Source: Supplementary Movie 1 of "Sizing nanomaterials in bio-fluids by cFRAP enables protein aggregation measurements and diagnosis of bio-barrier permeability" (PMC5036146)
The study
The authors use photobleaching on a confocal microscope to estimate sizes of fluorescent molecules in undiluted biological fluids. In one application, mice receive a mixture of FITC-dextrans (4 to 500 kDa) by mouth, and blood plasma is examined to study the intestinal barrier.

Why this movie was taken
It is an example measurement on a blood sample collected 7 h after LPS injection (septic shock model); dextrans were given by gavage 5 h before sampling. There are no cells to follow: a few microlitres of fluid lie between slide and coverslip. Green is presumably FITC-dextran fluorescence. Single panel; a rectangle is bleached with a 488 nm laser (10x objective, 0.45 NA; 25-50% bleaching intended). A white dashed square is drawn but not labelled; whether it marks the bleached or a reference area is unsure. The printed clock runs from t<0 (presumably before bleaching) to 52.0 s; frame intervals may be uneven. No scale bar; the stated bleach area is 50 µm.

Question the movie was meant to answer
How does fluorescence inside and around the bleached area change over time in this sample?

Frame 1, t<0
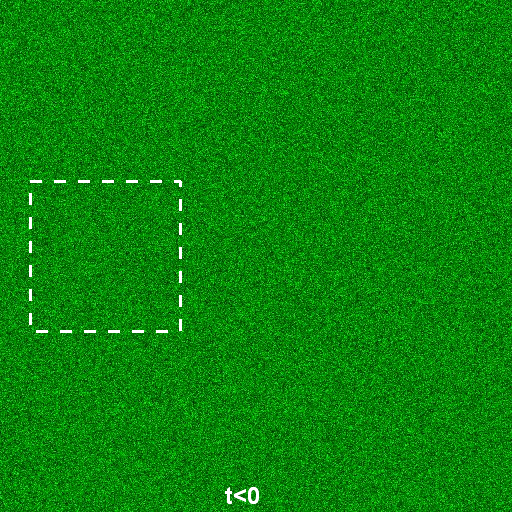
The fluid here is plasma from a mouse with LPS-induced septic shock, and its fluorescence presumably comes mainly from FITC-dextrans that passed from the gut lumen into the blood. In a healthy intestine, epithelial cells sealed by tight junctions let small solutes through sparingly and largely hold back macromolecules. In other work, LPS-driven inflammatory cytokines loosen these junctions and damage the epithelium, so larger molecules leak across. The mice swallowed dextrans of 4 to 500 kDa, so the sizes that reached the plasma record how selective the barrier still was, further shaped by renal clearance, which removes small dextrans fastest.

The experiment will read those sizes from motion. Bleaching destroys some fluorophores locally, and intact dextrans then diffuse in as bleached ones diffuse out; small chains move faster than large ones, at rates also set by plasma viscosity.

Before bleaching, the dextrans appear evenly mixed: mean fluorescence is essentially the same inside and outside the dashed square, with no clumps or depleted zones. The fine grain is probably detector noise from a dim sample, not individual molecules. Dextrans are surely diffusing already, but exchange between equally bright regions leaves no trace, and one uniform frame cannot reveal which sizes crossed.

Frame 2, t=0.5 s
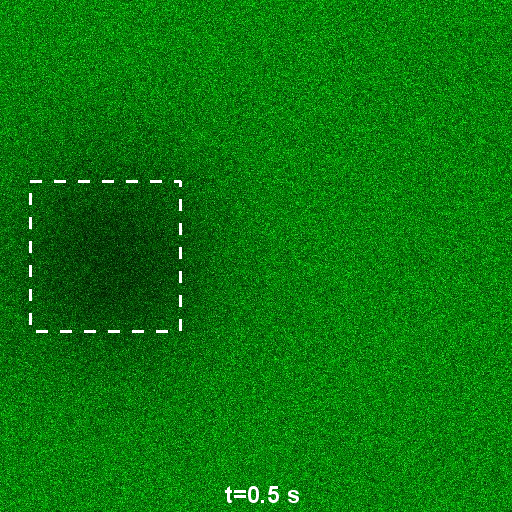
The laser has destroyed much of the FITC fluorescence in one patch of plasma, and the dextrans there are probably already mixing with their neighbours. The darkening is centred on the dashed square, so the square marks the bleached area. The dextran chains themselves should remain; most of the loss is of fluorophores, so the total concentration need not have changed.

The loss is deepest near the middle and fades gradually through the edges into the surrounding plasma, while distant plasma stays bright as a reservoir of intact dextran. Small dextrans can diffuse roughly 10 µm in half a second, and the largest only a few, so exchange during and just after bleaching could produce such soft borders. The spread of the bleaching beam also blurs them, however, so this single profile cannot give sizes. If the display is linear, the centre has lost about half of its fluorescence and the square as a whole about 43%, which fits the intended 25–50%.

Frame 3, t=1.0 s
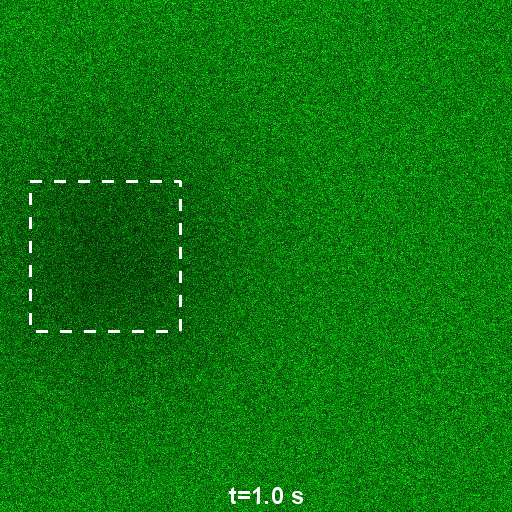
Fluorescent and bleached molecules are now visibly trading places. In half a second the square has brightened from about 57% to 66% of its unbleached level, most strongly at its darkest centre. If the square is the stated 50 µm, plasma within about 10 µm of its edge has hardly changed, because it gains from outside about what it loses inward, while plasma roughly 15–45 µm away has dimmed by about 3%. The dip is shallower but wider, and the total missing fluorescence is nearly the same. This conservation points to diffusion: fluorescein returning from a reversible dark state would shrink the total without dimming distant plasma. Bulk flow is unlikely to dominate, because the centre of the dip stays in place to within about 1 µm.

The spread is very quick for dextran. In other work, 4 kDa FITC-dextran diffuses at about 150 µm²/s in water (PMC3821608) and should be slower in plasma, yet this patch widens at least as fast as that. Small chains, shorter fragments or free dye must therefore carry much of the early exchange; the largest dextrans should move only about 4 µm in this time. A slow, large fraction could still be hidden.

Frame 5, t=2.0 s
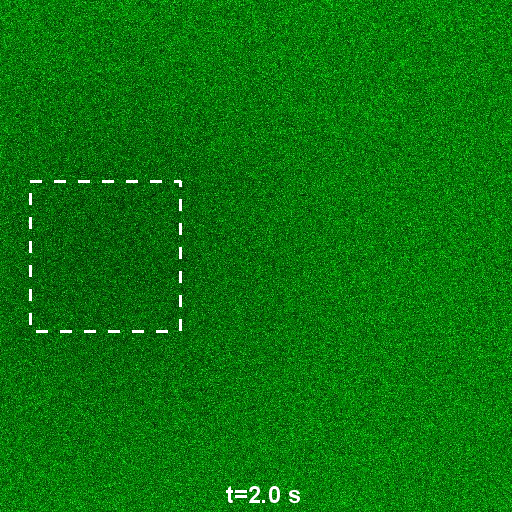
Intact and bleached molecules keep exchanging between the patch and the surrounding plasma, and the mixture is becoming more even. Over this second the square brightens in both half-second steps, from about 66% to 75% of its unbleached level, and its dark core becomes a shallow, broad depression. If the square is 50 µm wide, plasma close against its edge has also begun to recover, while plasma some 20–60 µm away dims further. Bleached molecules are thus moving outward through the near zone as intact ones move in.

The pace now says something about size. If the square is 50 µm and the display linear, the patch has been widening as if its molecules diffused at roughly 250–300 µm²/s. That is faster than 4 kDa dextran in water (about 150 µm²/s, PMC3821608), let alone in plasma, and far faster than a 500 kDa chain, whose centre should take over ten seconds to refill. Free dye or short labelled fragments are therefore serious candidates for much of the fast signal. The inference leans on scale: a square nearer 30 µm would bring the rate down to that of a 4 kDa dextran in plasma. The remaining dimness could be small molecules still equilibrating or larger ones lagging behind.

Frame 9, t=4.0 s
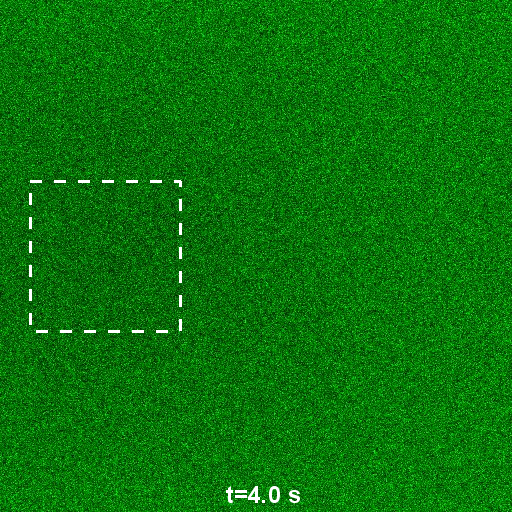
Diffusion keeps smoothing the fluorescent and bleached molecules, but the net exchange is slowing. Over these two seconds the plasma inside the square brightens steadily but only from about 75% to 80% of its unbleached level, each half-second adding less than the early steps did. By 4.0 s it is only about 3% dimmer than plasma just outside. Distant plasma keeps dimming slightly, so the deficit has become a broad dip without a clear border, still about 14% below distant plasma.

The slowdown does not by itself reveal large dextrans. Molecules move as fast as before, but with a shallower gradient fewer intact ones enter in excess of those leaving, and bleached chains must spread over an ever larger area. Even a single dextran size would therefore give a rapid start and a long tail. If the square is 50 µm wide, a 500 kDa chain would have barely refilled its centre by now, so small molecules, whether short dextrans or free dye, probably carried most of the recovery. A minority of large chains could still be hidden in the remaining dimness.

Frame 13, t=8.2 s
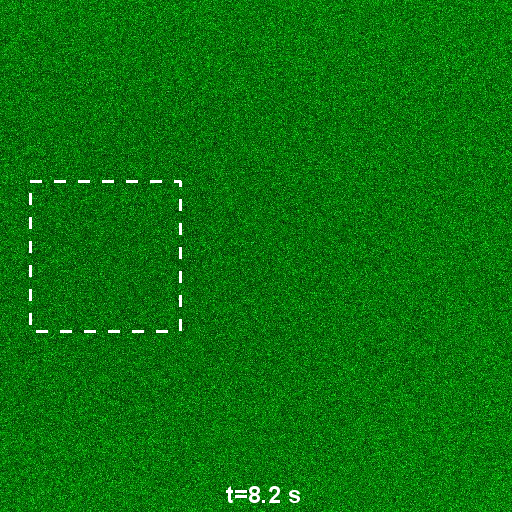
Intact and bleached molecules are now almost evenly mixed locally, but not across the whole view. Over these four seconds the square loses most of its remaining contrast with the plasma just outside, from about 3% to 1%. It brightens only from about 80% to 83% of its unbleached level, while distant plasma dims by about two points, so a broad dip about 9% deep remains relative to that distant plasma. The levelling is slow but steady, too gentle to notice between single frames.

This strengthens the case for a fast majority. If the square is 50 µm wide, a signal made mainly of 500 kDa chains should still have a clearly dark centre. Yet the dip is somewhat deeper than the very fast early spread alone would leave, so a slower minority may contribute, or the repeated imaging may be destroying some dye.

A fast majority would not mean the gut barrier held. In healthy mice 4 kDa dextran reaches plasma after gavage (PMC6024777), and five hours after LPS its plasma fluorescence rose about fivefold (PMC3820262). Weakened kidneys in sepsis probably also clear small chains more slowly, so they could dominate even if some large chains leaked through.

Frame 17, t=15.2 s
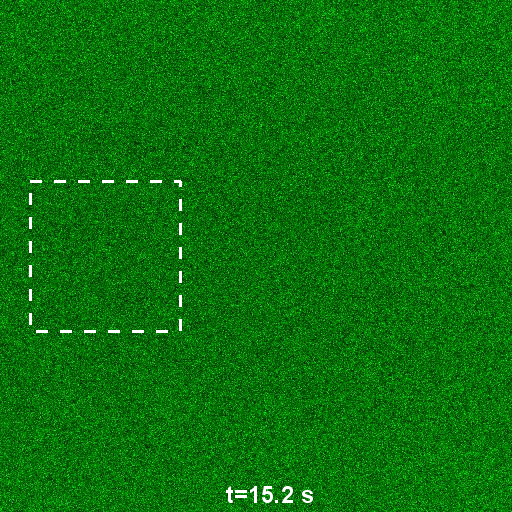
The molecules keep diffusing and the broad dip keeps flattening, though too gently to see between single frames. From 8.2 to 15.2 s the plasma inside the square holds at about 83% of its unbleached level while distant plasma dims by a further two to three points, so the dip relative to that plasma shrinks from about 9% to 6%. Because the view as a whole also loses fluorescence, spreading of bleached dextrans is not the only process: diffusion can redistribute the deficit but cannot enlarge it. Repeated imaging is probably destroying some dye across the view, or the excitation is drifting.

No sharp imprint of the square remains, which argues against a large share of the fluorescence being immobile, for example dextran stuck to the glass or trapped in a protein gel. If the square is 50 µm wide, a signal made only of 500 kDa chains should still keep more than half of its original deficit at the centre, so they are unlikely to dominate. A minority of large or mid-sized chains could still be present, but dye lost to imaging would have to be separated from it by fitting the whole recovery.

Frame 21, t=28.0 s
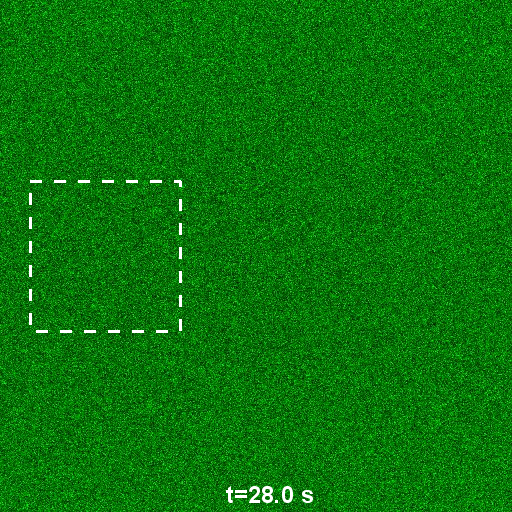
Intact molecules are still slowly replacing bleached ones, although the change is too gradual to catch by eye. From 15.2 to 28.0 s the plasma inside the square brightens from about 83% to 87% of its unbleached level, and distant plasma by about two points, so the broad dip shrinks from about 6% to 4%. The square itself is indistinguishable from the plasma immediately around it.

The longer wait adds information. If the square is 50 µm wide, a signal made only of 500 kDa chains should keep roughly half its original central deficit even now, so its absence further weakens the case for the largest chains dominating. Any minority of them would still be relaxing slowly.

The whole view brightens together, as expected if intact dextran diffuses in from beyond its borders; a small drift in excitation could look similar. Uneven illumination is a poor explanation for the broad dimness, because the plasma was even to within about 1% before bleaching. It more likely combines the spread-out bleached molecules with dye lost to repeated imaging, so it should not be read as a slow fraction.

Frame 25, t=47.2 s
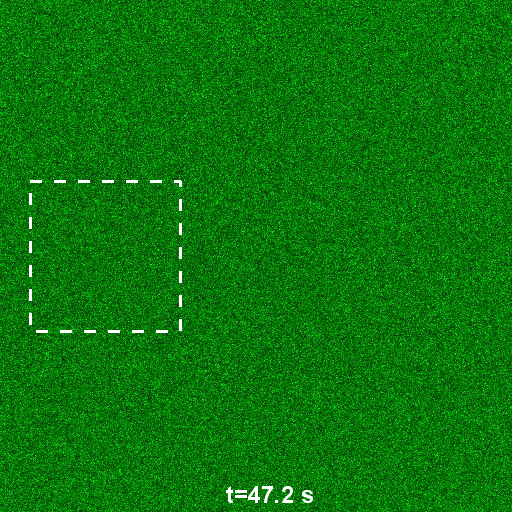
The plasma is still levelling, now very slowly. From 28.0 to 47.2 s fluorescence inside the square creeps from about 87% to 89% of its unbleached level while distant plasma gains less than one point, so the broad dip shrinks from about 4% to under 3%. The square stays matched to the plasma just outside it. Intact and bleached molecules must still be swapping places, but the swap leaves little trace once they are almost evenly mixed.

The extra 19 s adds little to the case against the largest chains dominating. If the square is 50 µm wide, a signal made only of 500 kDa chains should still keep roughly a third of its central deficit, whereas 4 kDa dextrans should keep only a few percent of theirs. A large-chain minority would now be even harder to see.

These late frames are a near-plateau, but one about a tenth below the starting level even far from the square. A fit that used them to tell slow dextran from dye that never moves would have to allow for this loss across the whole view, or it would invent an immobile share.

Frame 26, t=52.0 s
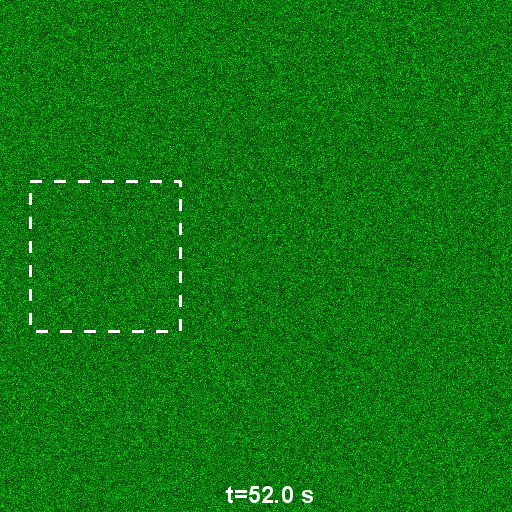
The plasma shows no clear net change over the last 4.8 s. Fluorescence inside the square stays matched to the plasma just outside and within about 2–3% of distant plasma; the slight brightening of the whole view is no larger than its usual frame-to-frame variation. The plasma ends about a tenth dimmer than before bleaching, inside and far from the square alike.

Taken together, the movie shows fast early refilling, a long slow levelling and no lasting imprint of the square, as expected for mostly mobile molecules spreading by diffusion. The uniform loss more likely reflects dye destroyed by repeated imaging, with some contribution from bleached molecules spread through the view, than dextran that cannot move. The signal is probably carried largely by small dextrans, shorter fragments or free dye, with large chains not excluded. Any fluorescein bound to albumin should move more slowly, like a mid-sized dextran, so the fastest early spread would have to come from unbound dye or very small fragments, if the square is really 50 µm wide.

The movie alone cannot say how leaky this gut became. That would require the fitted size distribution of this plasma compared with the swallowed mixture and with plasma from mice without LPS, allowing for renal clearance.

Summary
The plasma comes from a mouse with LPS-induced septic shock, and its fluorescence presumably comes mainly from swallowed FITC-dextrans that crossed the gut epithelium and escaped renal clearance. Before bleaching (t<0), these molecules appear evenly mixed. By 0.5 s the laser has destroyed about 43% of the fluorescence in the dashed square, and about half at its centre, leaving a soft-edged deficit.

Diffusion then swaps intact molecules for bleached ones. From 0.5 to 2.0 s the square rises from about 57% to 75% of its unbleached level while plasma further out dims, so the deficit becomes shallower and wider with little change in total. Net exchange slows by 4.0 s (80%) as the gradient flattens. By 8.2 s the square nearly matches the plasma just outside, but a broad dip of about 9% remains relative to distant plasma; it shrinks to about 6% at 15.2 s and 2% at 52.0 s. The whole view ends about a tenth dimmer than before bleaching, probably mostly from repeated imaging.

Small molecules diffuse faster than large ones, so the recovery carries size information. If the square is 50 µm wide, the early spread corresponds to roughly 250–300 µm²/s, faster than 4 kDa dextran in water (about 150 µm²/s, PMC3821608). Small dextrans, fragments or free dye therefore dominate the signal. A minority of large chains could be hidden.

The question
Fluorescence inside the square drops sharply at bleaching, rises quickly over the next two seconds, then climbs slowly to about 89% of its starting level. Close to the edge it hardly changes at first and then recovers with the square; farther out it dips as the deficit spreads (1.0 to 15.2 s) and later rises slightly. The movie answers this clearly in qualitative terms: t<0, 0.5 and 1.0 s show the loss and spread, 2.0 to 8.2 s the refilling, and 15.2 to 52.0 s a slow levelling that shows only when many points are averaged. It answers only partly in quantitative terms, because there is no scale bar and dye loss across the view overlaps with any slow recovery. The dextran sizes and the barrier's leakiness cannot be read by eye.

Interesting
1. The refilling is too fast for 500 kDa chains to dominate. The injured gut may still have been size-selective, or clearance and digestion may have altered what remained. In healthy mice 4 kDa dextran reaches plasma but 70 kDa is reported not to cross (PMC6024777), and LPS raised plasma 4 kDa dextran about fivefold (PMC3820262). I am fairly confident about the fast majority, but not its cause. Compare fitted sizes in portal and systemic plasma, with and without LPS, and after intravenous dextran.

2. Part of the fast signal might not be intact dextran, because the early spread outpaces even the smallest dextran given. Free fluorescein, short fragments or native plasma fluorophores could contribute, or the square could be smaller than 50 µm. Which one is a guess. Confirming the scale, ultrafiltration or size-exclusion chromatography, and plasma from LPS mice given no dextran would test it.

3. The square leaves no sharp imprint, so little fluorescence seems trapped or stuck. The septic plasma apparently does not gel on this scale, although anticoagulant could explain that. I am moderately sure that any immobile share is small; the incomplete return is shared by distant plasma, so it is not evidence for one. Imaging the same plasma without a bleach, plasma spiked with known dextrans, and deliberately clotted plasma would set the detection limit.

